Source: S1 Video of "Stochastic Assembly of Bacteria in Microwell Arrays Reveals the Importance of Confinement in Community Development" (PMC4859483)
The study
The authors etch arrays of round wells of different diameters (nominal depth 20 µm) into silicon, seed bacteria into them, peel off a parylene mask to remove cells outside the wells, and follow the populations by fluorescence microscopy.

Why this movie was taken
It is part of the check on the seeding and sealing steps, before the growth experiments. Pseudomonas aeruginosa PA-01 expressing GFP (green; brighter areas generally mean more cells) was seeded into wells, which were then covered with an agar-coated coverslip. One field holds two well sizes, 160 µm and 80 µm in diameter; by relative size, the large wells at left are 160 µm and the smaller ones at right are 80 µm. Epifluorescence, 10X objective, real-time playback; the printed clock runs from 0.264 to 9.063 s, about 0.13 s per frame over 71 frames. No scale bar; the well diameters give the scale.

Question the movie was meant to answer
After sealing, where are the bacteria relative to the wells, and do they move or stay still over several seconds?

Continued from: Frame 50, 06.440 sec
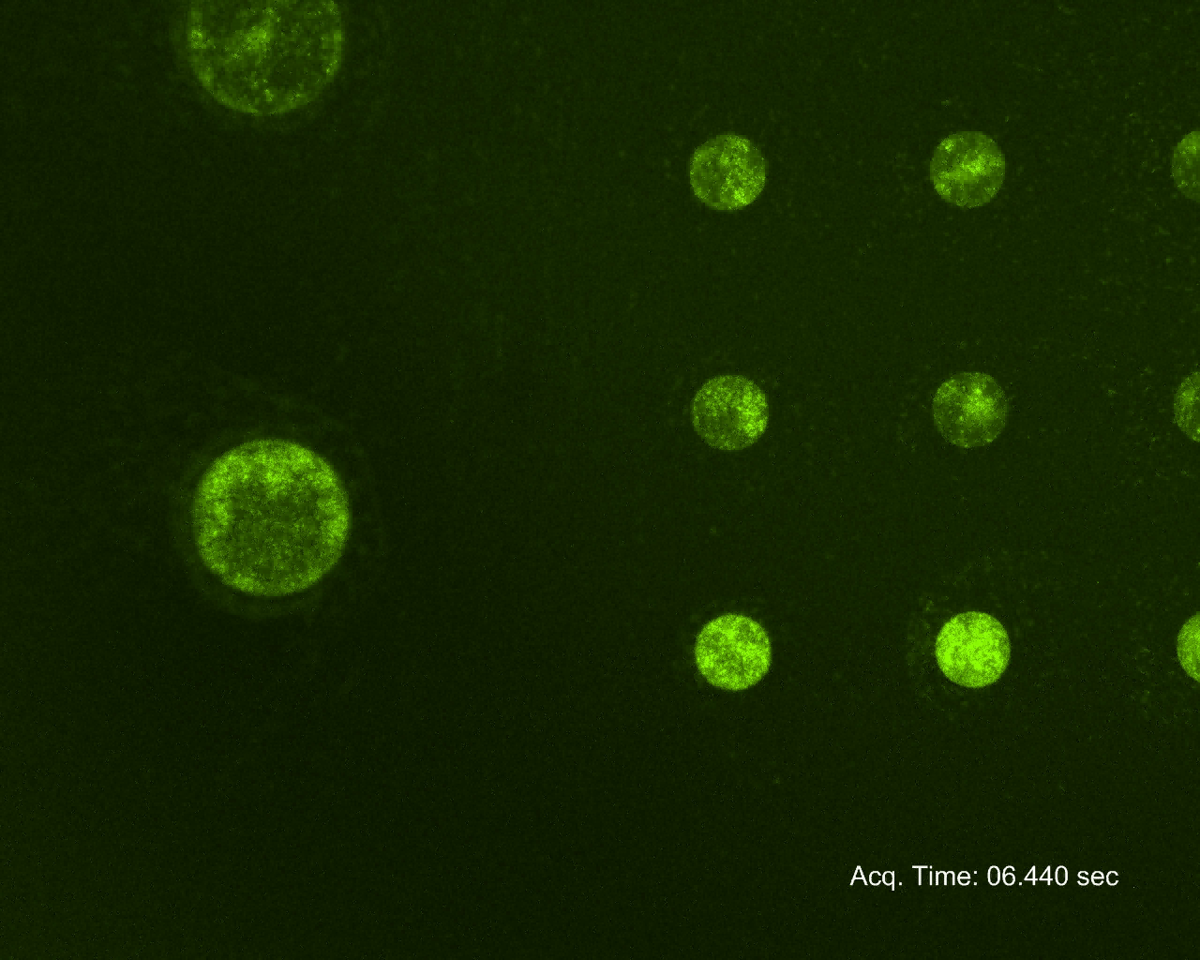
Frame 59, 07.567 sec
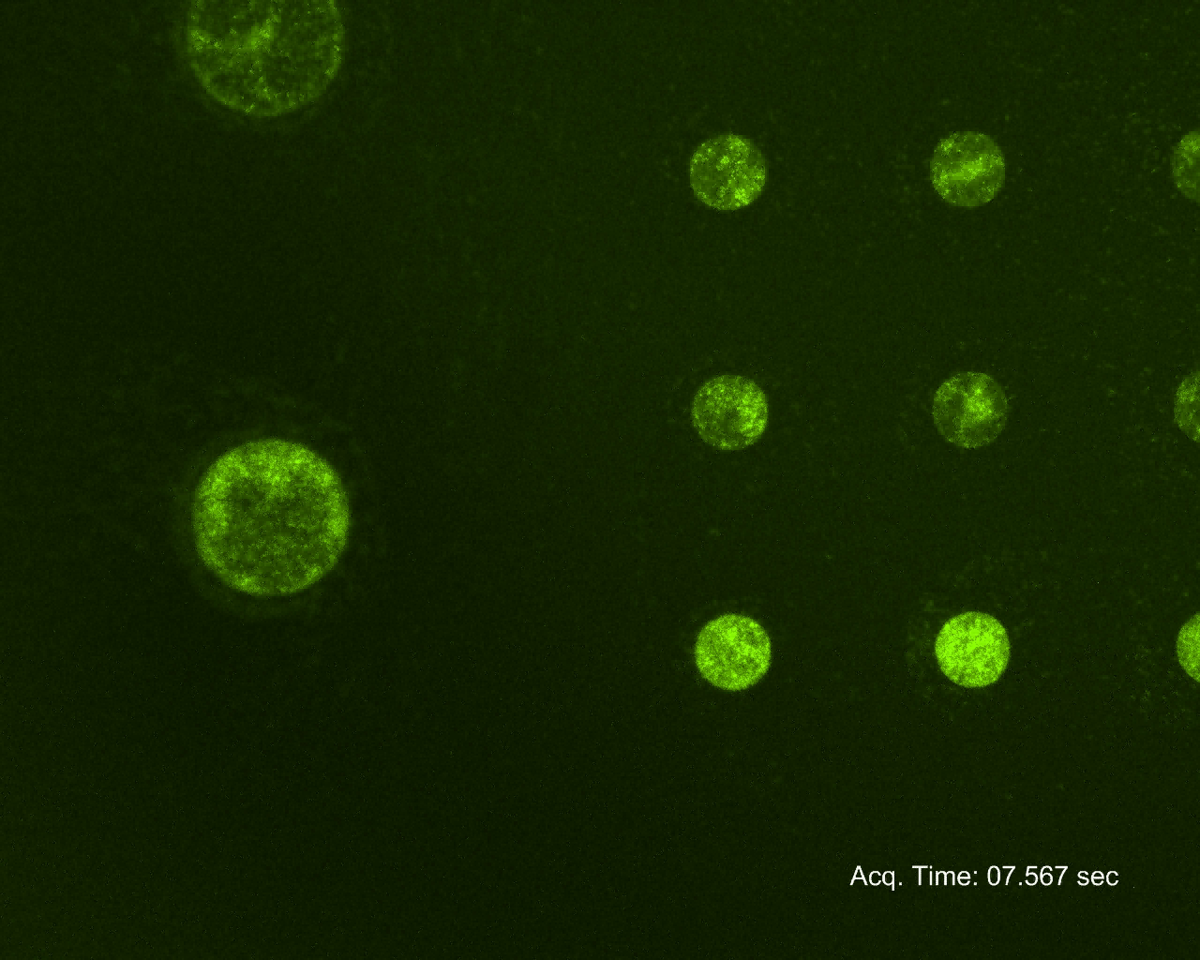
The bacteria continue shuffling locally, with little net redistribution in most wells. The band in the upper 80 µm well looks slightly narrower but keeps its tilt, so cells probably keep regrouping around a stable core. The left packed well is the exception: its coarse pattern keeps changing from second to second, and its middle, up to about a tenth denser than its surroundings a few seconds ago, has evened out. Elsewhere the grain keeps turning over with no obvious slowing since the start.

If this shuffling is swimming, its persistence suggests the cells still have energy to turn their flagella. Those motors run on the ion gradient across the membrane, which P. aeruginosa maintains mainly by respiring oxygen. Crowded cells can use up oxygen quickly, but these frames show no sign that sealing has stopped them yet; GFP brightness itself does not report oxygen or motility.

The packed and sparse wells keep their different loads and the stray cells outside stay put, so there is still no visible exchange between wells.

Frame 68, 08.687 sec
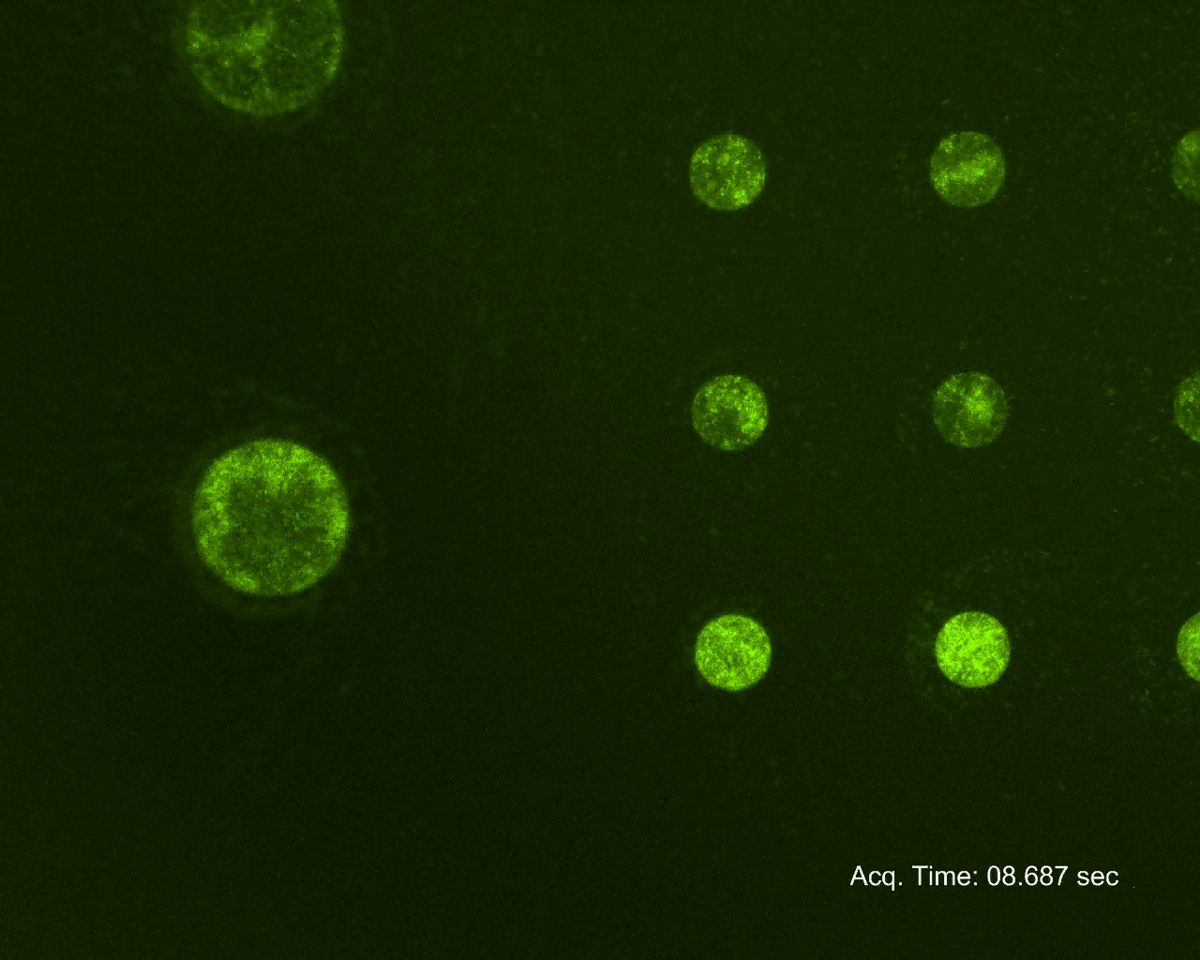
The bacteria remain confined and locally active to the end of this interval. In the packed lower-row 80 µm wells, the small gaps between cells keep rearranging, while the patches in the sparser wells and the 160 µm well's thin centre persist.

The wall margins help to separate attachment from wall-following. The left-hand middle-row 80 µm well has a darker interior and a brighter, uneven margin, and the partly visible 160 µm well has a thin rim along its wall. Many bright clumps along these margins have kept their positions through the movie, with only slight wandering, where swimmers circling the wall at tens of micrometres per second would have gone right round a small well. Attached cells therefore fit the margins better than a stream of wall-followers, although light scattered by the etched edge could contribute. The broad, lopsided zones still fit uneven seeding.

Over more than 8 s, no cells visibly cross a wall and the stray cells outside stay put, so the seal holds against rapid swimming escape. Pilus-driven crawling, typically well under 1 µm/s, would be too slow to rule out here.

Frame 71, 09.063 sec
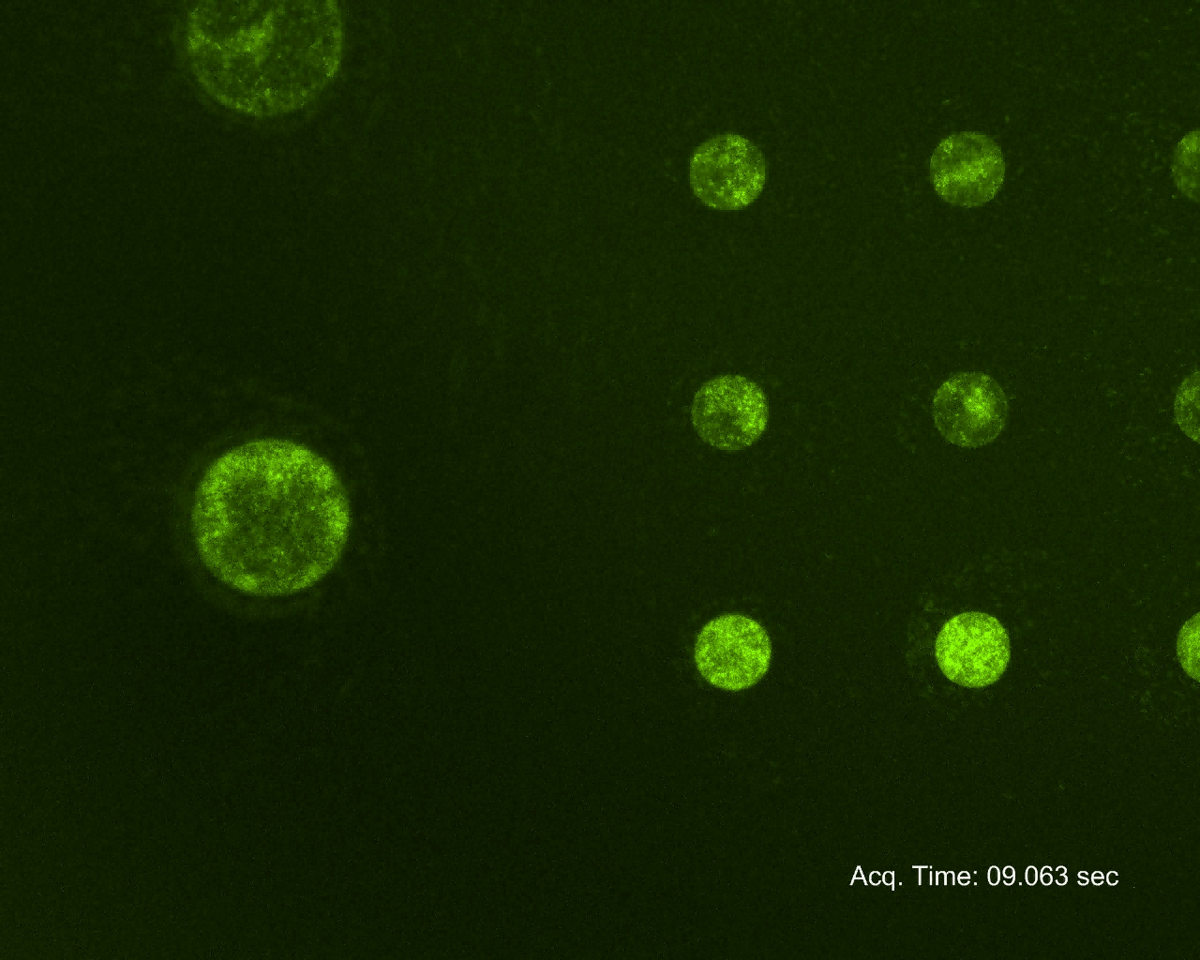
The bacteria end the movie as they began, confined to their wells and shuffling locally. In these last four tenths of a second, the fine grain of the packed lower-row 80 µm wells changes again, while the upper well's band, the middle-row patch and the 160 µm well's sparse centre persist.

Over nearly 9 s, then, most populations stay still as wholes while some cells within them move, most likely by swimming or jostling among attached or crowded neighbours; only the left packed well has clearly rearranged its coarse density. The finest flicker, at single-cell size, is partly camera noise, which grows with brightness, but noise cannot explain groupings about 10 µm across that change progressively over a second. Killed or flagellum-less cells would show how much of that movement needs flagella. The wells are 15 to 20% dimmer than at the start and the stray cells have faded too, as bleaching would produce.

The faint cells outside show no clear travel and none visibly crosses a wall, so sealing holds on this timescale; whether it holds through hours of growth is untested here.

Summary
Silicon walls hold each *P. aeruginosa* population sideways and the agar lid closes it above, so swimming cells should be confined while water and small solutes still diffuse through the agar. At 0.264 s, nearly all the GFP signal already lay inside the wells, unevenly loaded: the lowest row of 80 µm wells was packed, the wells above were patchier, and the complete 160 µm well was denser around its periphery.

From 0.264 to 9.063 s most populations kept these arrangements while their grain changed. The finest flicker is partly camera noise, but groupings about 10 µm across turned over progressively, commonly within about a second. In the 160 µm well's thin centre this matches spreading at about 10 µm²/s, some 25 times faster than Brownian motion of a cell this size, so swimming or active jostling probably drives it. No single cell was followed. The lasting patches suggest that many cells are attached, clumped or hemmed in by neighbours; only the left packed well clearly rearranged its coarse density. Every well dimmed by 15 to 20%, as did the stray cells outside, which fits GFP bleaching. I saw no lasting swirl, no obvious slowing, and no cells crossing a wall. Nine seconds is too short for growth to matter.

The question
The movie answers the location part clearly: after sealing, the bacteria are overwhelmingly inside the wells, with faint, probably stray cells outside. The frames at 0.264, 5.320 and 9.063 s show the same sharp boundaries.

It answers the movement part in outline. Most populations stay still as wholes: the middle-row patch, the upper well's band and the 160 µm well's sparse centre persist throughout. Within wells some cells do move, faster than diffusion allows, while the stray cells outside hold their positions. Without tracks or a non-motile control, the moving fraction, the single-cell speed and the share due to flagella remain unknown.

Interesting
1. Packed wells share the lowest row, and the right-hand one, cut by the field edge, is also bright. Settling or drying during seeding may have followed a gradient across the chip. The difference is clear, its cause a guess. Mapping brightness across whole arrays after seeding in different chip orientations would test this.

2. Patches outlast the movement within them, so a stationary core may coexist with a mobile fraction. The 160 µm well shows it best: the texture of its sparse centre turns over in a second or two, yet the dense periphery does not fill it. Early attachment is one explanation, crowding and short, reversed runs another; I am confident in the persistence and the movement, less in the cause. Faster, higher-magnification imaging of wild-type, flagellum-less, pilus-less and killed cells would separate these.

3. Faint specks form a partial halo around the packed lower well. Sealing may have squeezed cells out of an overfull well and pinned them under the agar, where they could later grow between wells. Confidence is low, because fainter specks surround most wells, sparse ones included, and mask peeling could also leave them. Imaging the same wells before and after sealing, then for hours, would test both ideas.

